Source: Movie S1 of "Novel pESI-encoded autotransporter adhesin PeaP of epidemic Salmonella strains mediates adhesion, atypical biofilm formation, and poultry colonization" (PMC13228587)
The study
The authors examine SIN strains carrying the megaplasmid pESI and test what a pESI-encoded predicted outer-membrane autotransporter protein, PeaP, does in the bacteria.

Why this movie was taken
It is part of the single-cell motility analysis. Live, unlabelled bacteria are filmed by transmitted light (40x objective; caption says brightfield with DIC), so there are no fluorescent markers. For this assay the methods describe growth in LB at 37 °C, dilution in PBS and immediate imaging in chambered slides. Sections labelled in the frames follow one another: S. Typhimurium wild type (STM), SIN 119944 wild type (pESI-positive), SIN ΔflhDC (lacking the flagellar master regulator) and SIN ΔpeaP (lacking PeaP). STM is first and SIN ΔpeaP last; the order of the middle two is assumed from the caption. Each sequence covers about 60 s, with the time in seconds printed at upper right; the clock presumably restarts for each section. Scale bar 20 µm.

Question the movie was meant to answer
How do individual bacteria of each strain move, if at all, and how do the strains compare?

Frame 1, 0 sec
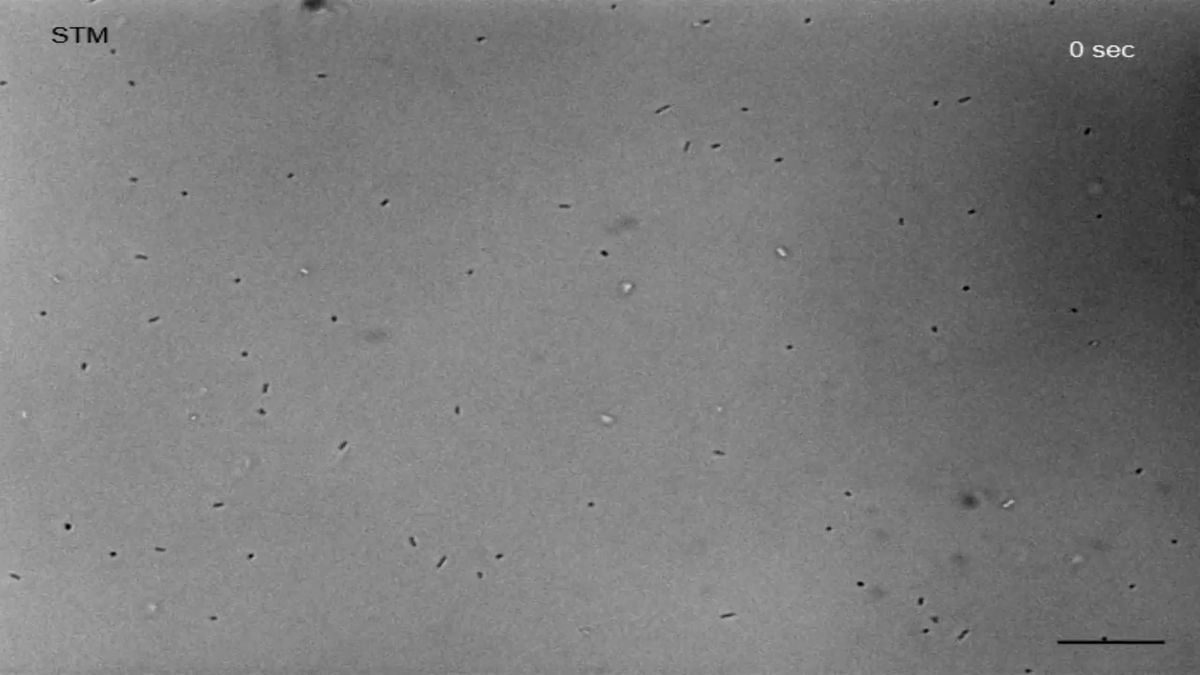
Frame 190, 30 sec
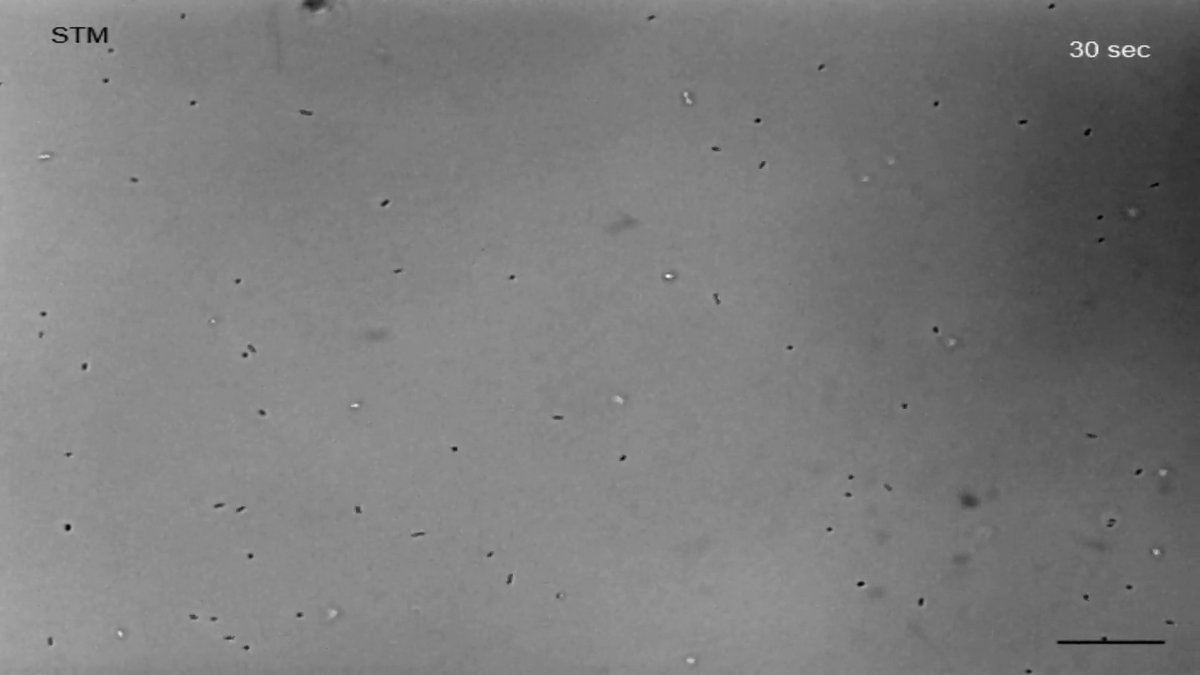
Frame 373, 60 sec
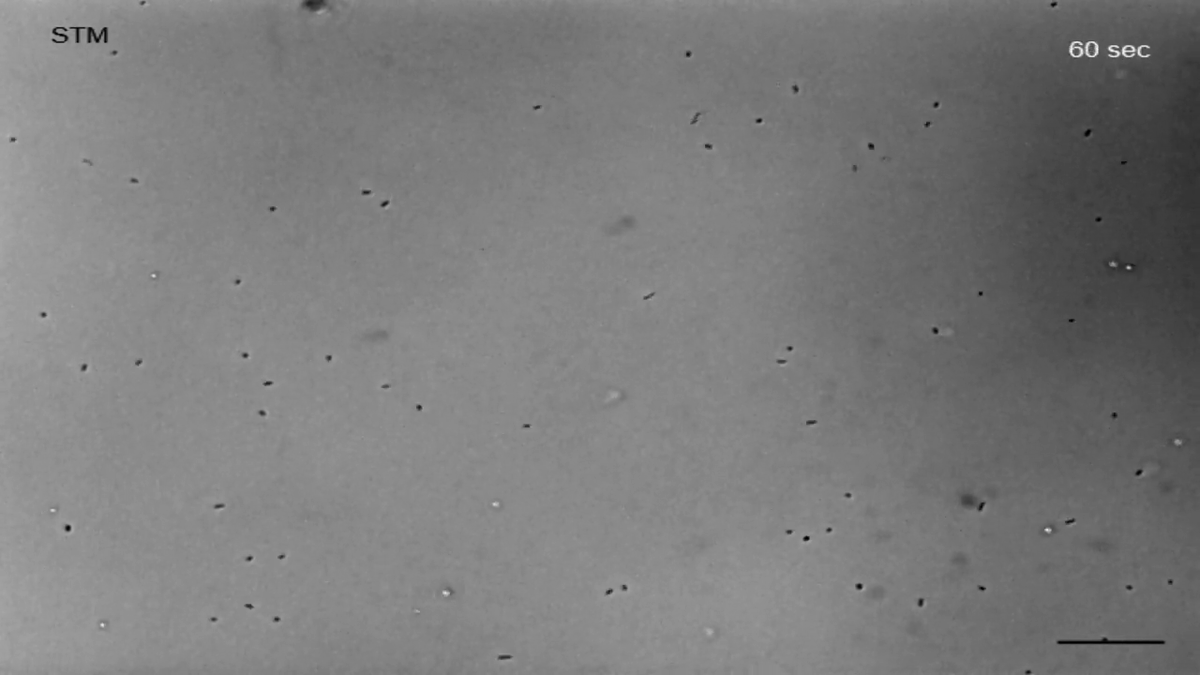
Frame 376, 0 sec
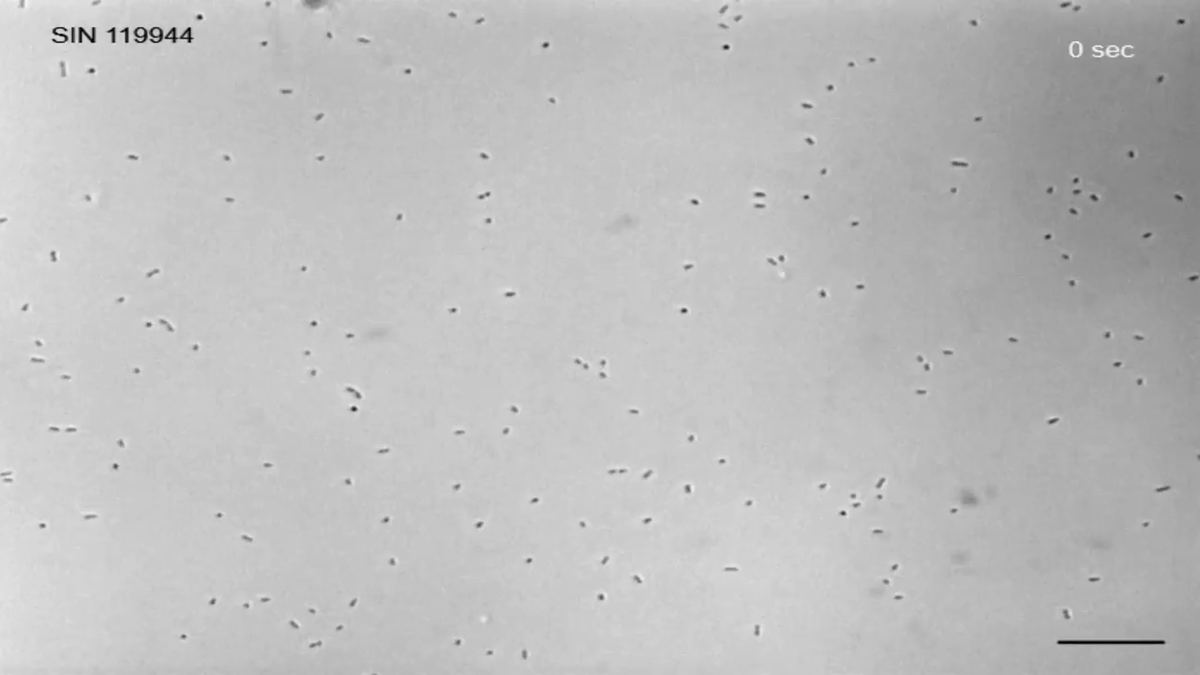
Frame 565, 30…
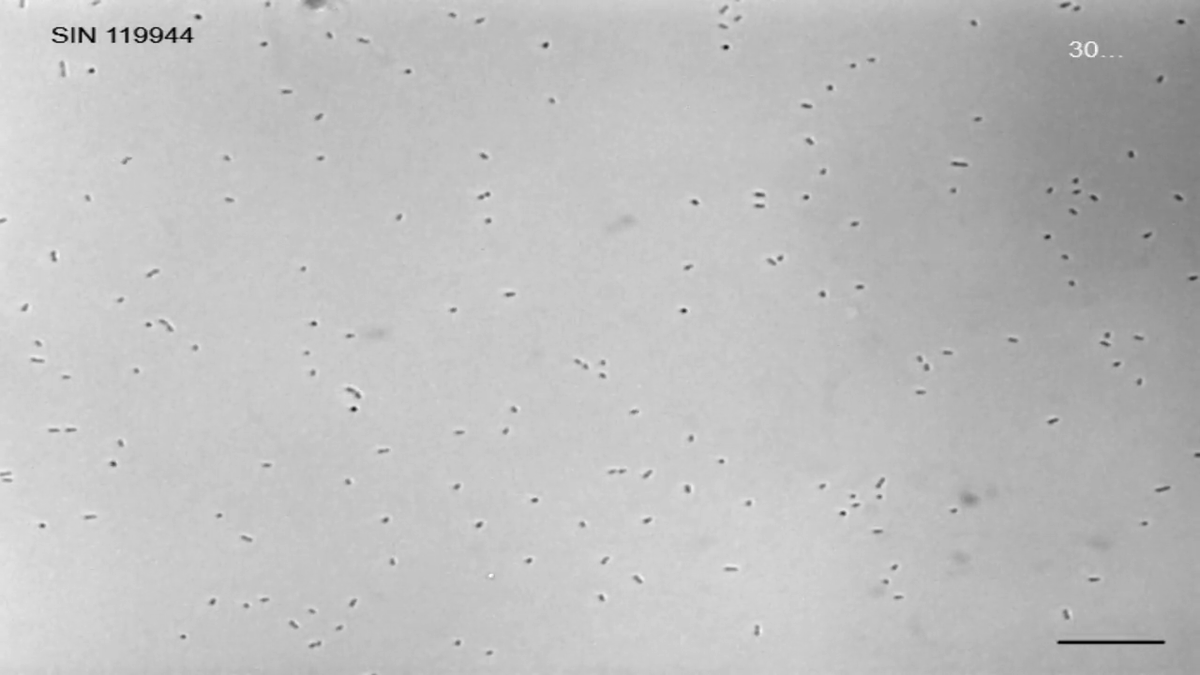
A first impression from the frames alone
Firmness of hold sorts by PeaP status, not by species or motility alone. Seen: four to five in ten anchored cells shift detectably between half-seconds in S. Typhimurium and ΔpeaP, against about one in ten in the parent and ΔflhDC. Inference: the two firm populations are expected to carry PeaP and the two loose ones to lack it (S. Typhimurium presumably has no pESI here). PeaP could therefore stiffen the contact whether or not flagella are present. The same two loose fields are also the ones full of swimmers, so flagellar tugging, collisions or stirring are strong alternatives.

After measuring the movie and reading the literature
Half the loose "anchored" Salmonella drift freely
About half of the Salmonella that looked loosely anchored in the two swimming strains are drifting freely and are not attached; among truly held cells a smaller excess of wobblers remains compared with the parent, but one field per strain cannot tell whether PeaP or flagella cause it.

Missing tests first. The claim that PeaP itself stiffens the bond needs a dpeaP dflhDC double mutant, replicate fields and fast imaging. None exists here. The one internal test, dflhDC against dpeaP, does not support it: lasting cells step 28 and 25 nm (p=0.37), and loose held cells are 0/15 and 8/50 (p=0.18), a result too small to settle either way.

A bacterium on glass can be held stiffly, held by a weak or single bond that lets it wobble or spin, or merely float close to the surface. The first reader's 'anchored' class mixes these. With 4-10 s of residence, 37-49% of STM and 28-42% of dpeaP cells move more than 60 nm per half-second, against 6-8% of the parent, near the reader's numbers. But 6 of 13 loose STM tracks and 7 of 15 loose dpeaP tracks spread linearly in time, with diffusion coefficients of 0.15-0.31 um2/s. The single dflhDC diffuser, which lacks flagella, gives 0.26. These cells are unattached and drift by Brownian motion, some changing from bright to dark as they change focus. They say nothing of bond firmness.

With the diffusers set aside, loose held cells are 7/29 in STM, 8/50 in dpeaP, 8/158 in the parent and 0/15 in dflhDC. So part of the first reader's pattern survives: STM (p=0.003) and dpeaP (p=0.027) exceed the parent, at about two in ten, not four to five. These tests treat cells in one field as independent and are uncorrected. The parent's held cells are also steadier overall, 15 nm. Its section has the lowest noise and steadier dust, yet frozen cells with real background noise step only 10-13 nm in every section, so a real difference may remain. Against my earlier reading, dwell filtering partly broke the tracks of loose cells; stitching makes dpeaP 6/44 against 6/153 (p=0.028).

The cause is untested. One STM cell clearly spins in place, but half of the remaining dpeaP tracks creep. Swimmer collisions add little.

The paper counts adherent and swimming cells and suggests that adhesion may counter rotating flagella. It labels only 9-21% of parent cells PeaP-positive, so the held cells' PeaP status is unknown. Residual motion shrinking with adhesion force is established, as is spinning of tethered cells. What remains is a small, unreplicated excess of weakly held cells in fields lacking PeaP that also swim: ordinary, and confounded.

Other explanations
1. PeaP stiffens the contact whatever the flagella do (first reader). For: parent steps smallest (15 v 25 nm in dpeaP); held loose cells 8/158 v 8/50 (p=0.027); dflhDC 0/15. Against: in small steps dflhDC is not firmer than dpeaP (28 v 25 nm, p=0.37); imaging is also steadier in the SIN section. Not excluded: the zero of 15 fits it as well as it fits 'no flagella'. About 10%.
2. PeaP holds flagellated cells against their own motors (the source paper's proposal). For: same counts; fits dflhDC being still for lack of flagella. Against: few dpeaP cells rotate; parent and dpeaP filmed once each. About 20% as a distinct effect.
3. Swimmer collisions or stirring. For: dpeaP and STM steps rise 14-19% with a swimmer within 15 px, where images overlap. Against: no rise beyond 15 px. About 5%.
4. Noise or compression only. For: lowest noise in the parent section. Against: frozen-cell floor 10-13 nm in all sections; it omits codec error on moving cells. About 10% for the baseline parent difference; cannot give the diffusers or spinners.
5. Dwell filter hides wobblers by breaking their tracks. Tested: stitching raises lasting loose dpeaP from 5/44 to 6/44, and >=60 frames to 9-10/48-49 v 6-8/155-157 parent (p about 0.002), but at least three of the added ones are the diffusing wanderers.

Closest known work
Nearest: PMC5491521 (opened in passages). Same: residual motion of bacteria adhering to glass, listed amplitudes such as 17-25 nm, falling with adhesion force. Differs: coccal strains, AFM, no PeaP or flagellar mutants. Left as new: only the per-strain count of loosely held cells in these Salmonella, cause unknown.
PMC6855561 (opened in passages): surface-tethered Pseudomonas rotate, then stop, attach flat or detach. Same class as the one clear spinning STM cell; differs in organism and antibody tethering.
PMC13228587 (source, opened): same strains; adhesion numbers and motility, not residual motion.
PMC3406100 (search opening only, not opened): near-surface swimming of S. Typhimurium.

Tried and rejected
My own first reading, that the loose class is mostly short-stay pivoting visitors driven by flagella: rejected. MSD shows 6/13 STM and 7/15 dpeaP loose tracks are free diffusers, and several dpeaP short tracks are pieces of longer wanderers. My claim that lasting cells do not differ on loose count also weakened: after stitching dpeaP 6/44 v parent 6/153 gives p=0.028. Stage drift: 0.009-0.054 px median, subtracted. Dust as anchored cells: removed. Swimmer collisions: small. Estimator bias: patch-shift method gives 33/16/26/25 nm. Near-duplicate STM frames 31-43: brief, do not create the class. Code errors in checks and part of 9 were redone.

